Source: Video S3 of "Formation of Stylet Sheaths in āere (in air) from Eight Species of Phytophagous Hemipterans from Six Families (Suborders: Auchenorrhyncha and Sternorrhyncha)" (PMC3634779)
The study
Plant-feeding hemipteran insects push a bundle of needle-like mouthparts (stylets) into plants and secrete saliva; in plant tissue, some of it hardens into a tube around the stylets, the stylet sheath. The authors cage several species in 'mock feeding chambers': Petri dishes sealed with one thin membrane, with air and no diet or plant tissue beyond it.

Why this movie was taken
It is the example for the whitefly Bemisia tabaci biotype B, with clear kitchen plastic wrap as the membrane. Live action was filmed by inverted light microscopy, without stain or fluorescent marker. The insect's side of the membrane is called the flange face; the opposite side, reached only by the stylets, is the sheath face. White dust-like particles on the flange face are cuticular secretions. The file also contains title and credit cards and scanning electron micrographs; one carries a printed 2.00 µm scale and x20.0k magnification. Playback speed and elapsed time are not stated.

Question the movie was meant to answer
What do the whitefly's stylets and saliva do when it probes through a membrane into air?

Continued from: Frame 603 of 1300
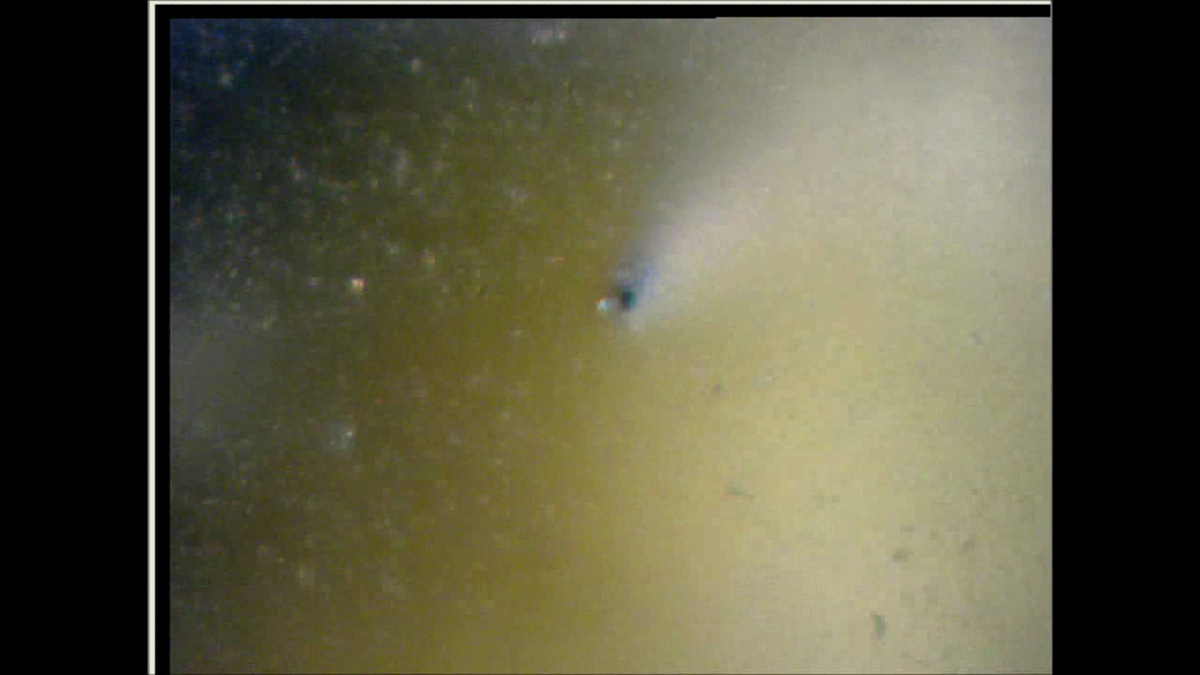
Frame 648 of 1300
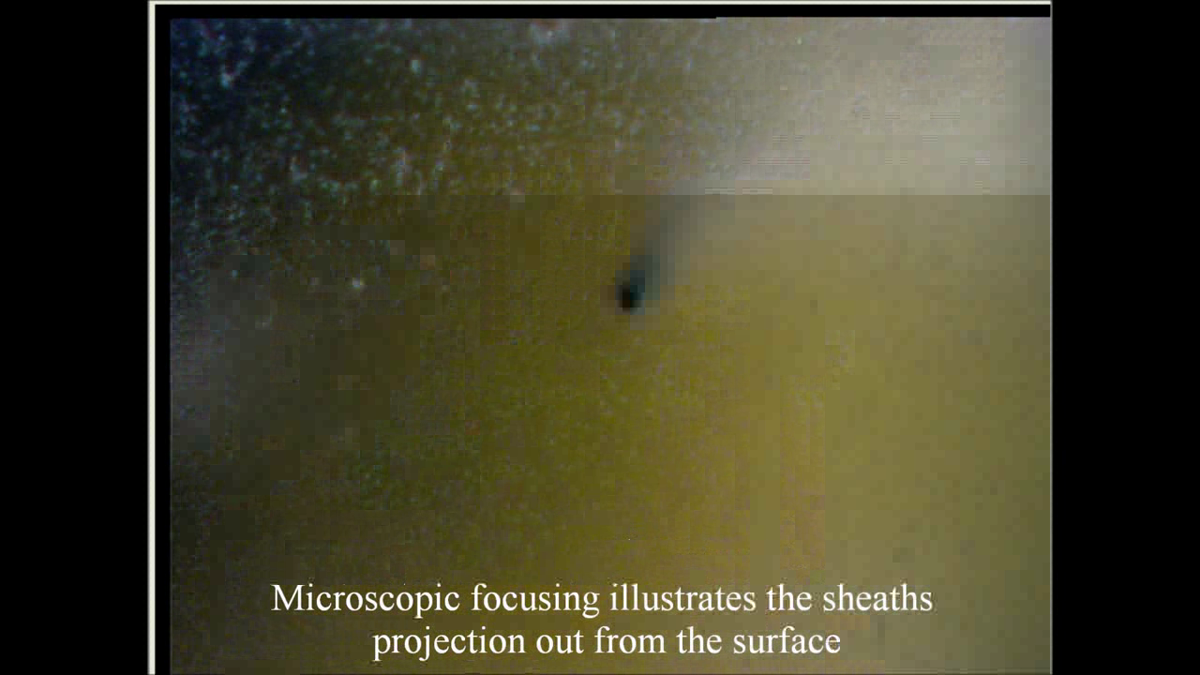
The whitefly's saliva appears to stand off the plastic wrap into the air, held at the puncture with no plant wall around it. As the specks and fine relief of the film sharpen and the labial tip darkens, the glint beside it steadily swells into a pale, almost invisible disc, so its bright surface lies at a different depth from the membrane. The caption says this focusing shows the sheath projecting outward, which strengthens the sheath-face placement. The insect did not withdraw it: the fading follows the focus, and the labium stays put.

Holding a raised shape suggests saliva that sets or is stiff enough to support itself, perhaps around the stylets, though a bead held by surface tension is not excluded.

A pale, granular fringe sharpens around the labial tip. It could be wax, or saliva deposited at the entry point, as some hemipterans do in a salivary flange. At the very end the light falls sharply, and glint and fringe, both seen by reflection, drop out of sight with it; that is a change of lighting, not a response. No growth or stylet stroke is visible.

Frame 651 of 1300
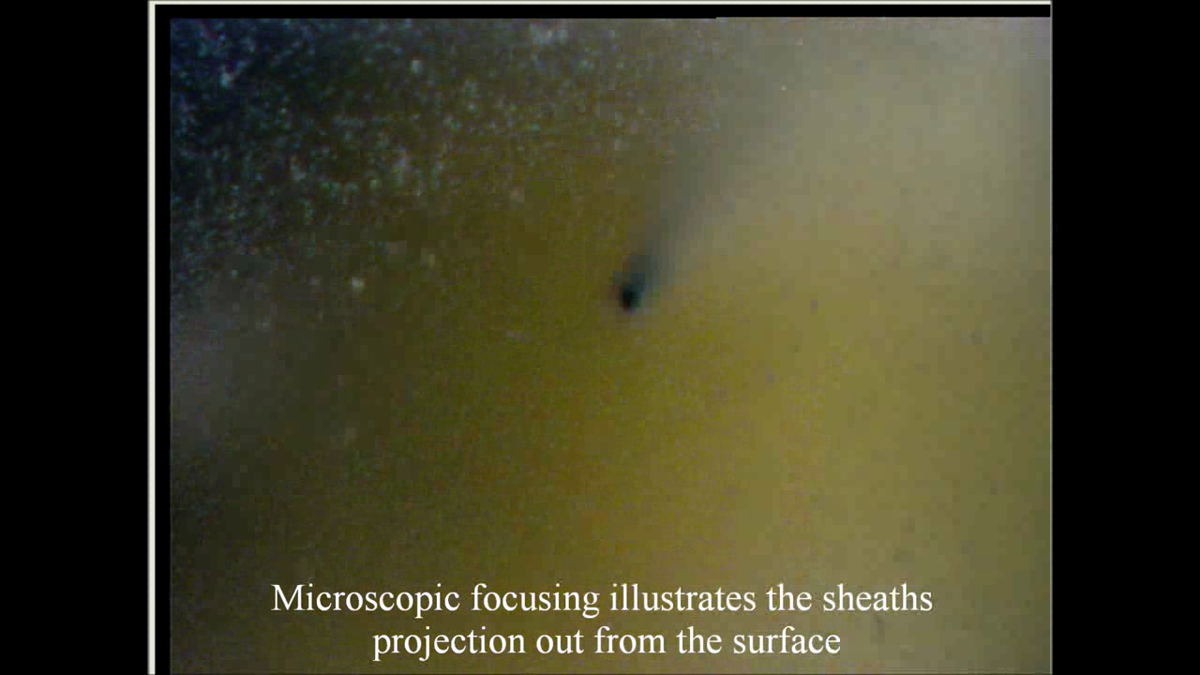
The whitefly keeps its labial tip on the same spot of the plastic wrap, with no visible stylet stroke, withdrawal or new saliva over these three frames. The sharp-edged brightness step behind the tip disappears as the picture is redrawn, but the view as a whole remains darker than before, so the lighting has really dropped.

The labium is dark and compact only at its tip and fades into a broad blur behind it. That fits a labium sloping up from the film toward the head, with just its end pressed down to guide the stylets through one small opening.

The saliva glint is not distinguishable in this dimmer, blocky picture, and neither is the pale fringe around the tip. Both were seen by reflected light, so their absence says nothing about whether the sheath persists or whether saliva or wax was deposited at the entry point.

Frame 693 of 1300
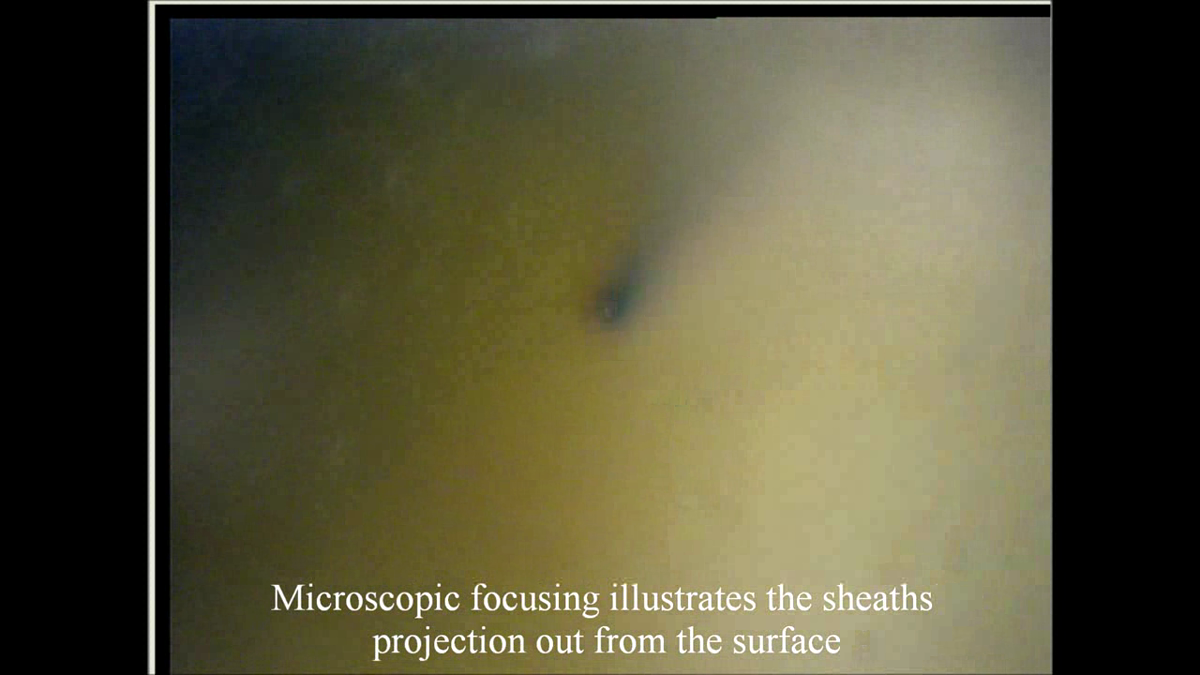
The saliva structure persists at the whitefly's puncture: as the light recovers and the film's specks blur, a pale point returns just outside the labial tip, in the place the glint held before. That rules out withdrawal or collapse as the reason for its disappearance. It reappears as the film goes out of focus, the same relation as before, which supports a structure standing off the membrane, as the caption says. It is much dimmer than earlier at similar focus, as expected of a reflection under reduced light, and not necessarily a loss of material.

Focus then moves farther, and the point fades while the labial tip softens into a long smear. Labium and film marks also shift together here, so the view moved and the labium neither extended nor left its site. The faint, blocky patch within the dark tip at the end lies away from the glint's place and is probably a picture fault, not saliva.

The saliva holds its place without plant walls to mould it. That suits gelled sheath material, perhaps still supported by stylets inside, but a bead held by surface tension remains possible. No stylet stroke or sheath growth is visible.

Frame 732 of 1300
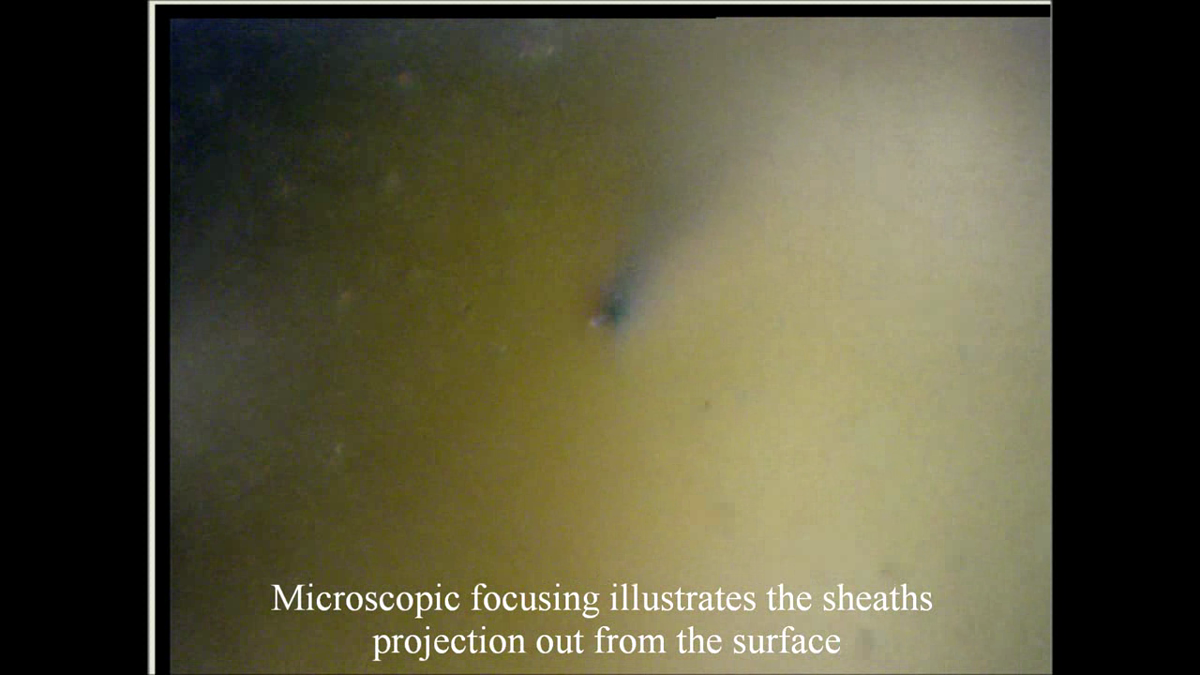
The whitefly keeps its labial tip on the same puncture, and the sheath saliva is still beside it. Focus first goes so far from the film that the labium becomes a shapeless shadow and the pale point almost disappears; as it returns, the point is picked up at the edge of that shadow before the labial tip is well formed, and the film marks and tip then sharpen. By the end the tip is softening again and the point is becoming more distinct. The order of return, deposit before labial tip, fits saliva projecting from the film into the air.

Measured against the marks on the film, the point lies where the glint lay before, so it is the same deposit, even though the view has shifted and the light is weaker. The insect has not withdrawn and probed again. The point sits to one side of the labial tip, so the sheath may lean that way from the puncture. A wax fragment is unlikely, because a flake on the flange face should sharpen with the film. No stylet stroke or added saliva is visible.

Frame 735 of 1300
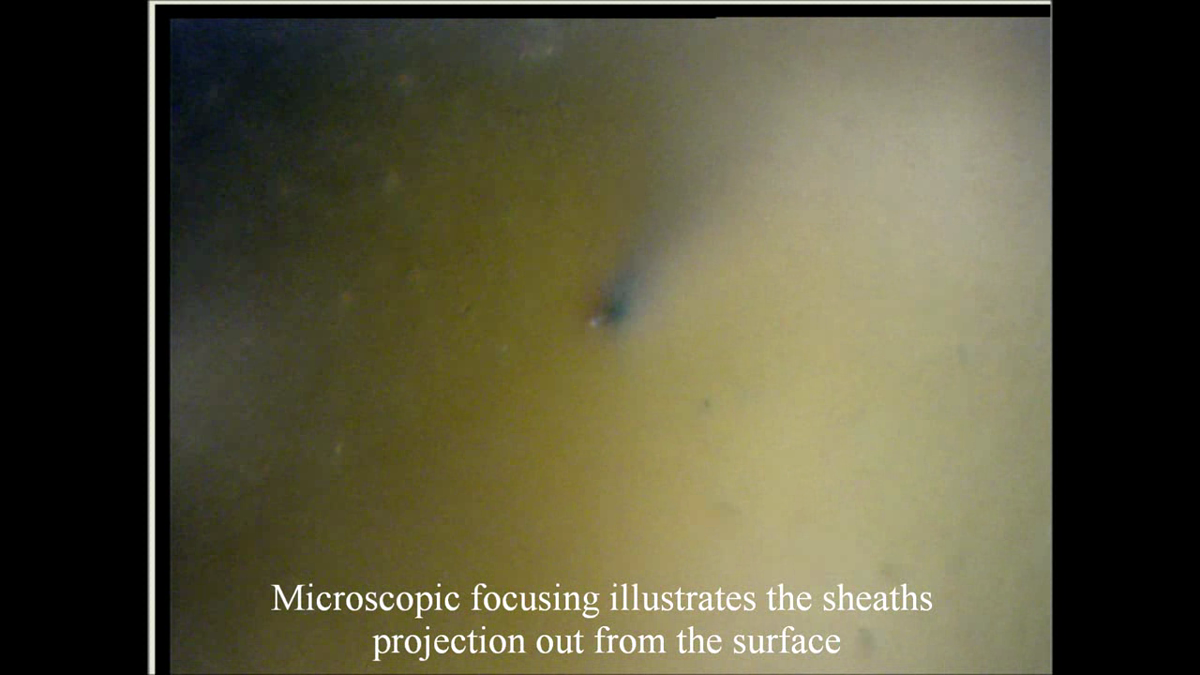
The whitefly keeps its labial tip on the same puncture, and the saliva structure neither lengthens nor shifts over these three frames. The pale point at the tip's edge becomes slightly more distinct while the labial tip and several of the film's specks soften. The focal plane is therefore leaving the plastic and meeting material that stands beyond it, which favours sheath saliva over a wax fragment lying flat on the flange face.

The brightening is no sign of fresh secretion, since the point keeps its place and approximate size. A salivary gel that sets on release would hold this position without plant walls, but these frames cannot show whether it has hardened, or whether stylets still lie inside it.

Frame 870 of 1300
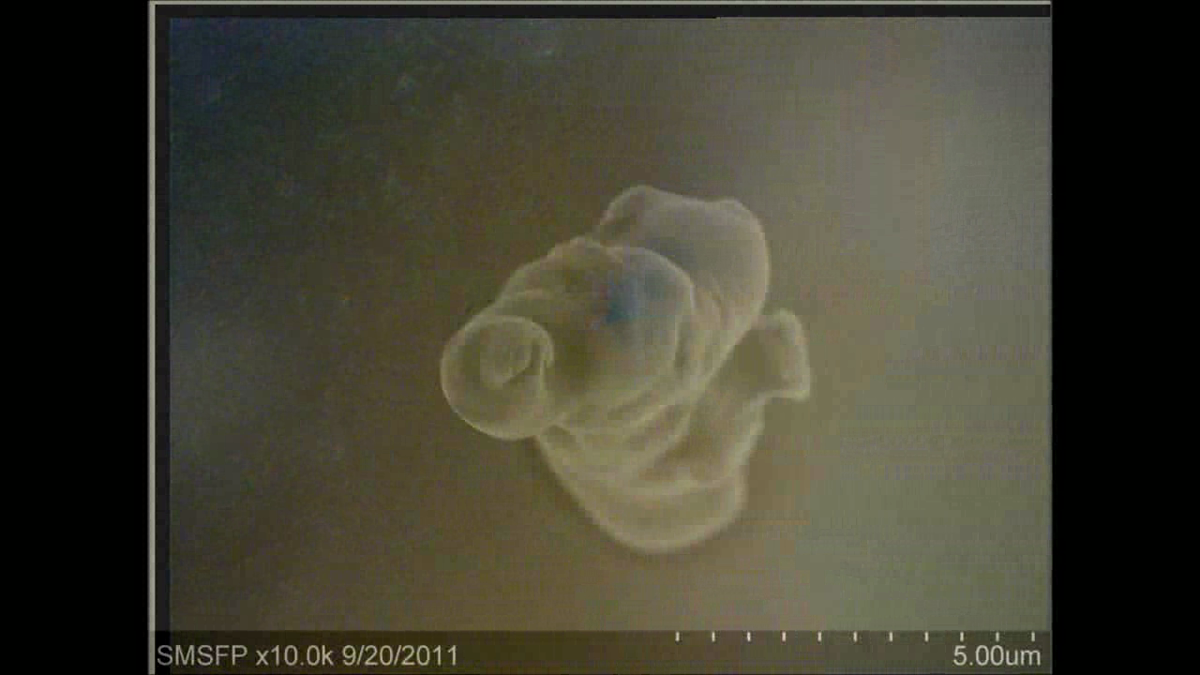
The whitefly's saliva sets into a solid, self-supporting sheath without plant walls to mould it, judging from the scanning electron micrograph now dissolving in. A liquid bead would not be expected to keep such folds and lobes through drying and vacuum, so the surface-tension alternative I kept open is now unlikely, at least for the finished deposit. Whether this is the same sheath, and how fast it hardened, is not shown.

By the printed 5.00 µm scale, the deposit is about 5 µm across, with rounded lobes, a bead of roughly 1.5 µm bearing a curved rim, and a short side stub. The lobes probably record successive saliva pulses, each gelling enough to hold its outline as the next was added. The rim could mark a stylet exit or a collapsed bead, and the stub a second stylet direction.

Before the dissolve, the labium held its site while focus crossed the film twice more. Each time the labial tip and specks sharpened, the pale point swelled and dimmed, and it was crispest only after they had blurred, which repeats the evidence for projection into air. Pale flecks again rimmed the labial tip when it was sharp, either wax or saliva at the entry point. The dark patch on the sheath is the fading labial tip.

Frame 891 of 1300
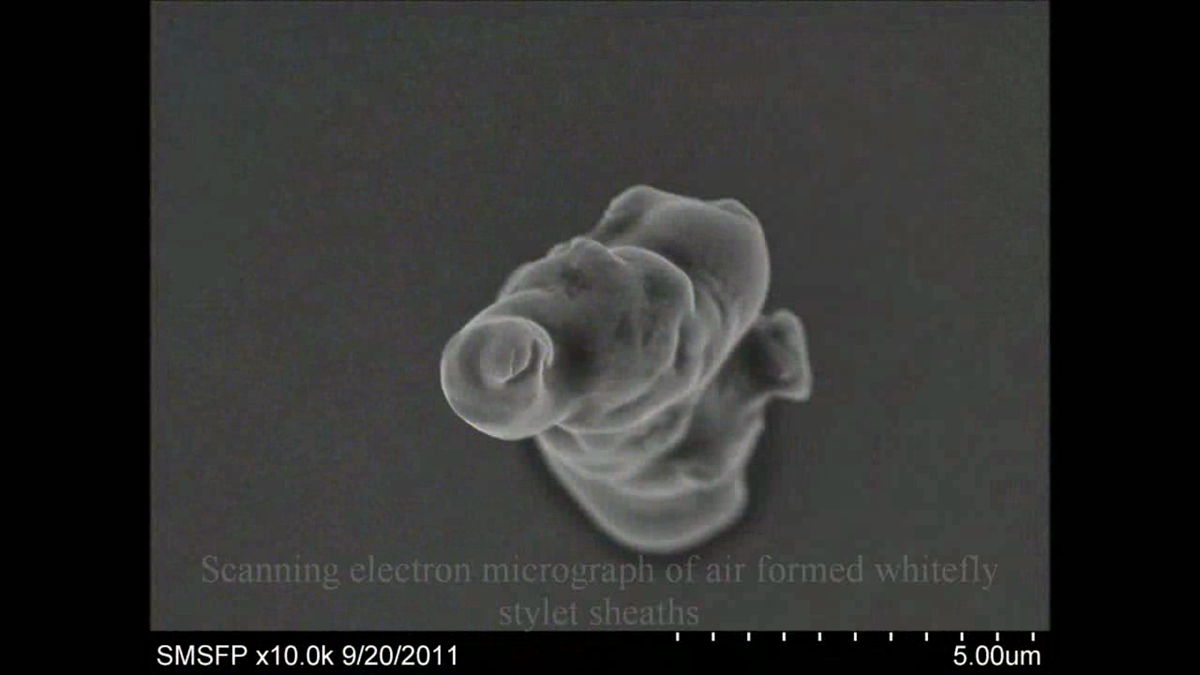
The whitefly's finished sheath is now clear, and the caption confirms that it formed in air. It is a still micrograph, so nothing grows here. The dark patch vanishes with the last of the live shot, as expected if it was the labial tip.

The saliva built upward from the film in stacked, overlapping folds, narrowing from a broad base lobe to the end bead. Each fold keeps its own edge, which supports the idea of successive pulses that gelled before the next could fully merge; shrinkage on drying could have deepened the creases. The surrounding film looks bare, so this saliva did not spread widely, consistent with rapid setting at the stylet exit.

The end bead's rim surrounds a shallow recess, possibly where the stylets pulled out and the opening closed or sagged, but no open canal is visible. No stylets protrude, so they were either withdrawn or are buried. The dished side stub may be a short branch from a redirected stylet push.

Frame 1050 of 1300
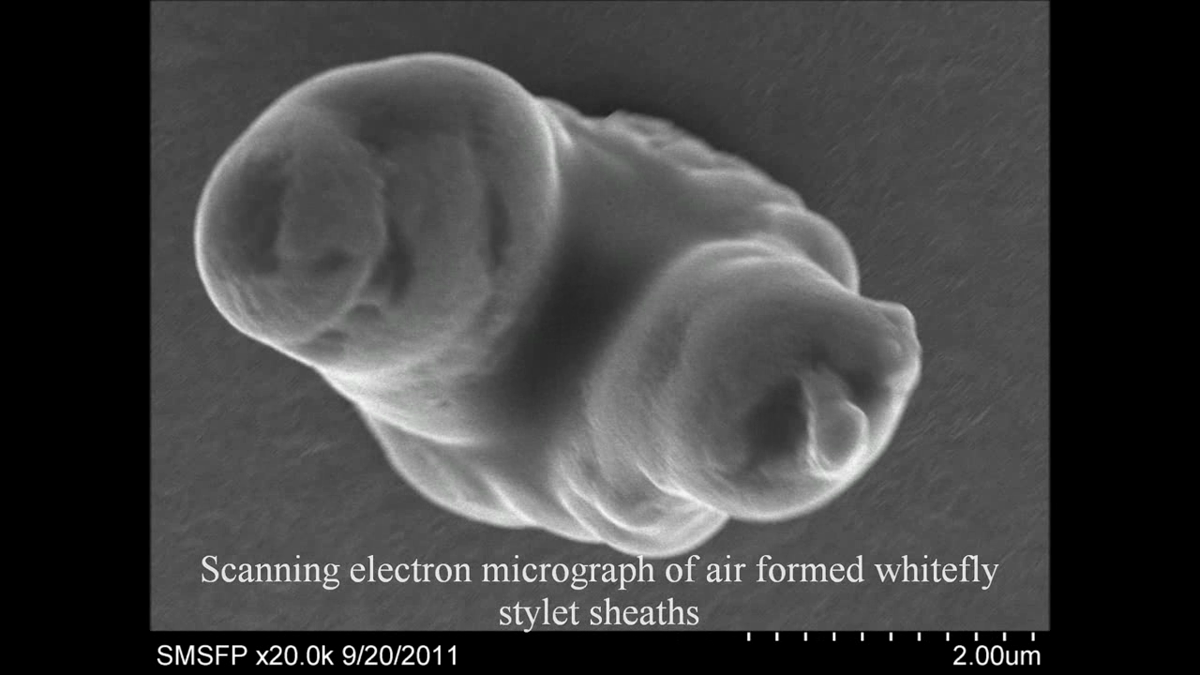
A second whitefly sheath, probably from another probe, takes a different final form: two thick, rounded lobes rise from one folded base. The deposit did not grow or split here; the movie dissolves from one still micrograph to another at twice the magnification. By the printed scale it is also about 5 µm across, with lobes of roughly 2.5 µm.

The shared base suggests that the insect partly withdrew its stylets, then pushed them out at a new angle through the same puncture, adding saliva along each path. In plants, stylets are known to make branched sheaths this way. This strengthens my reading of the first sheath's side stub as a short branch, although two probes close together could also have fused.

The ridged flanks fit stepwise gelling. One lobe ends in a pit partly filled by a small knob, perhaps a stylet exit plugged by the last saliva; the other is wrinkled and apparently closed, possibly from drying. Neither shows a protruding stylet or a clear canal.

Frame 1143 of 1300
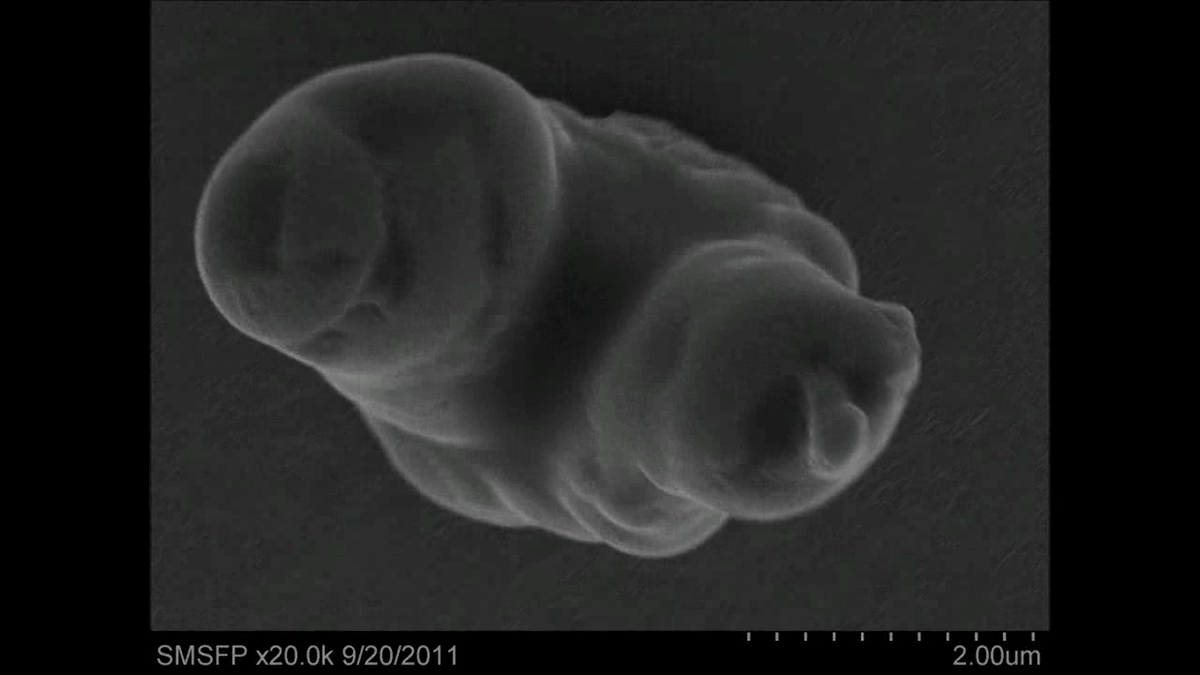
The finished whitefly sheath does not change: its two lobes, folded base and knob-filled pit keep their outlines while the still micrograph fades to black, so the darkening is an edit and not a loss of material.

With the caption gone, the film beside the base shows no obvious spread saliva, which supports a secretion that gels close to the stylet exit before it can wet the plastic. The caption's plural "sheaths" may cover both micrographs or these two lobes, so two neighbouring probes that fused remain a real alternative to the single branched probe I favoured.

Together, the views show that saliva can set into a raised sheath without plant tissue to mould it. In the plant, that ability probably lets the sheath bridge air spaces between cells. How stylet strokes and saliva pulses are timed remains inferred, because formation was never seen.

